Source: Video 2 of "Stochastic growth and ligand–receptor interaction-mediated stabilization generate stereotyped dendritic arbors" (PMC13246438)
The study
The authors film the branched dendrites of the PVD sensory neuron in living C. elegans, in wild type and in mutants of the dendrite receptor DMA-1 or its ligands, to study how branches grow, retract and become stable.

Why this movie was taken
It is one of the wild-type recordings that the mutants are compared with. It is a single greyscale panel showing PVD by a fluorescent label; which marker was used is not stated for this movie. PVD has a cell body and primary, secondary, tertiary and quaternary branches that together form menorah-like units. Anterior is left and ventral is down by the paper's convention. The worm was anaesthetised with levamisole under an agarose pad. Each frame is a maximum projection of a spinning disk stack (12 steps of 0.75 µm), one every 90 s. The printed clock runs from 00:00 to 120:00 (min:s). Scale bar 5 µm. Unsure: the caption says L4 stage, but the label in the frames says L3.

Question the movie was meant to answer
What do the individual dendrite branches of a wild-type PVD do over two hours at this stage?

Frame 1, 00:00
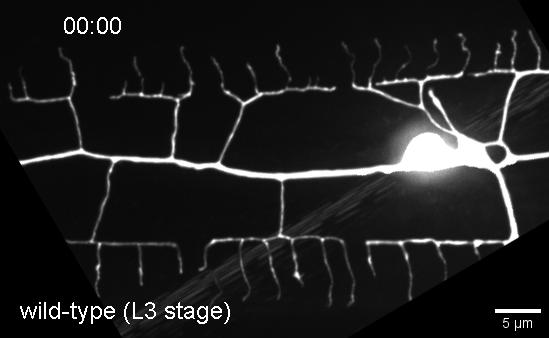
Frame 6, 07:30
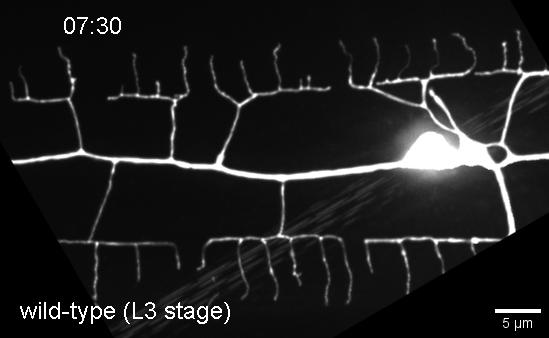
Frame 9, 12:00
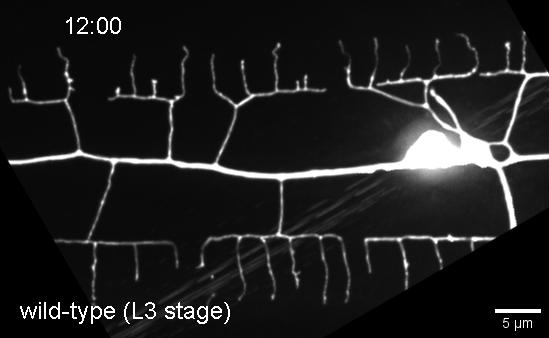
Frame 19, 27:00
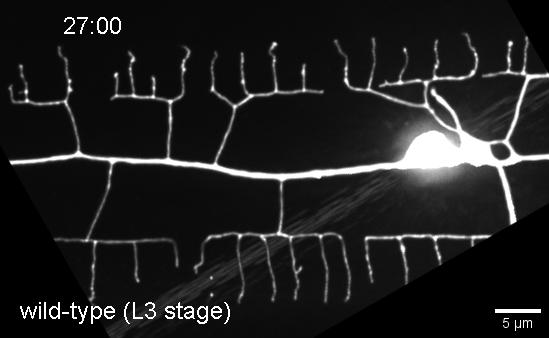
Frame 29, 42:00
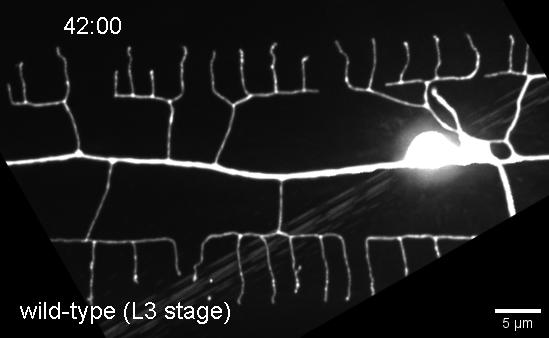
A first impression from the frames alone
Surplus tertiary retracts and stops at the outermost quaternary, leaving a square corner. Seen: three free tertiary overhangs shorten by about 1–2 µm or more, and each stops at the base of the last quaternary, which survives. No trimmed end goes past that base. Known: in other work, a tertiary tip turns to become a quaternary after self-avoidance (PMC6605669). Here the corner forms by removing tertiary beyond an existing quaternary, which is a different route to the same shape. Inference: a quaternary base may act as an anchor that halts retraction, so menorah edges could be set by where quaternaries have already formed.

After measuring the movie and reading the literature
Overhanging dendrite ends trim back to side branches
In one normal worm, four of the five free branch ends followed in a touch neuron shrank slowly, by about 1 to 3 micrometres, back to the last upright side branch and left a square corner, but a shrinking end can hardly do anything else while that side branch survives.

PVD builds comb-like menorahs: a tertiary branch runs along the body and quaternaries rise from it. In this wild-type recording several tertiaries begin with a free end projecting beyond the last quaternary. The first reader saw three of these overhangs shrink to the quaternary base. That is correct, and there is a fourth: 4 of the 5 dorsal ends followed, in one animal.

The test that the anchor idea needs, removing the outermost quaternary, cannot be run on these movies, so whether the base stops retraction is untested.

Kymographs along locally registered tertiaries show these ends shortening by about 1.2 to 3 µm at 0.03 to 0.07 µm/min and stopping at the outermost quaternary. The stop is not perfectly abrupt: two ends halt about 0.3 µm beyond the base and creep in, and the fit for the posterior menorah is poor. Three ends finish by frame 47, before the late loss of focus; the fourth finishes around frames 62 to 65 while its own tertiary is still bright. So these corners form by removal of dendrite. The visible ventral ends are corners already at frame 1.

A shrinking free tip disappears when it reaches a branch point, and can go further only if the quaternary is lost. That no end passes a surviving quaternary is therefore expected from geometry. In the fifth end, in the first dorsal menorah, the terminal upright branch shrinks away by about frame 46, so such branches do not always hold. The remaining stub shortens by only about 2 px before focus fades there, so continued retraction is uncertain.

What starts the trimming is also untested. The posterior menorah's end lies close to its neighbour's corner just before it withdraws, and the soma menorah's end overlaps its neighbour, as in self-avoidance. The other two face open gaps, though contact before filming is possible. Quaternary growth at the overhang's expense fits two menorahs but not the posterior one, where the quaternary stays near 4.1 µm while about 3 µm is trimmed.

No other movie opened repeats it (0 of 3): the younger wild type has one overhang that barely shortens, and sax-7 mutants lack menorahs.

The source paper pools retraction lengths and branches lost and calls this stage largely stable; I found nothing on where ends stop. PMC6605669 describes tertiary self-avoidance and tips that turn to make a quaternary. Trimming to an existing quaternary is a variant of this. Two older PVD studies could not be opened.

The decisive test is to ablate an outermost quaternary after trimming and see whether the tertiary retracts to the next.

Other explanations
1. A quaternary base actively halts retraction (about 15%). For: 0 of 4 corners lost after trimming. Against: not separable from topology here; 1 of 5 terminal upright branches and one small inner quaternary are lost. No receptor or ligand signal is shown.
2. Competition: the growing quaternary draws material from the overhang (about 5%; could act together with the main explanation). For: the outer quaternary rises while the overhang shortens in the second and third menorahs (third: 0.5 to about 4 µm). Against: in the posterior menorah it stays at 4.1-4.2 µm through frames 26-66 while about 3 µm is trimmed; in the soma menorah it is already 4.6 µm when the main trimming starts.
3. Focus or bleaching artefact (about 2%). Against: trimming precedes the fade, and neighbouring tertiary stays bright. It cannot be excluded for the late shortening in the first menorah.
4. Stress from levamisole, agarose or light as the trigger of retraction: not excluded, about 10-15%, and compatible with the main explanation. Against: quaternaries grow in the same period.

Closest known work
PMC6605669 (opened, passages) is nearest: tertiary ends from adjacent menorahs grow, touch and retract, leaving a gap; 'the tips of 3° branches typically execute a right-angle turn after the self-avoidance response to produce a 4° dendrite'. Same: tertiary retraction and a corner at the menorah edge. Left as new: in 4 ends of one animal the corner is an existing quaternary exposed when the overhang is removed.
PMC13246438 (source, passages): ligand contact prevents retraction; no stop-site analysis found.
PMC4169376 (opened, passages): gaps between tertiaries and retraction speed of secondaries in kpc-1; no stop site in those passages.
PMC4811766 (opened): word search gave no match, so uninformative.
PMC7837678 (not opened; search summary): fly comb-shaped dendrite made by growth then retraction.
PMC2919608 and PMC3057141, older PVD studies, were not in the open collection, so an earlier description is possible.

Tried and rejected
Focus loss and bleaching as the cause: rejected for the four trimmed ends, not for the late change in the first menorah. Ventral menorahs: the visible ends between menorahs are already corners at frame 1, so they give no trimming events. The sax-7 movies as a negative control: no comparable structure. Tip-edge width and automatic quaternary height were unstable in several frames where branches overlap or fade, mainly the soma and posterior menorahs, so they are not used as evidence of sharpness. Literature searches gave no report of tertiary trimming to a quaternary base.

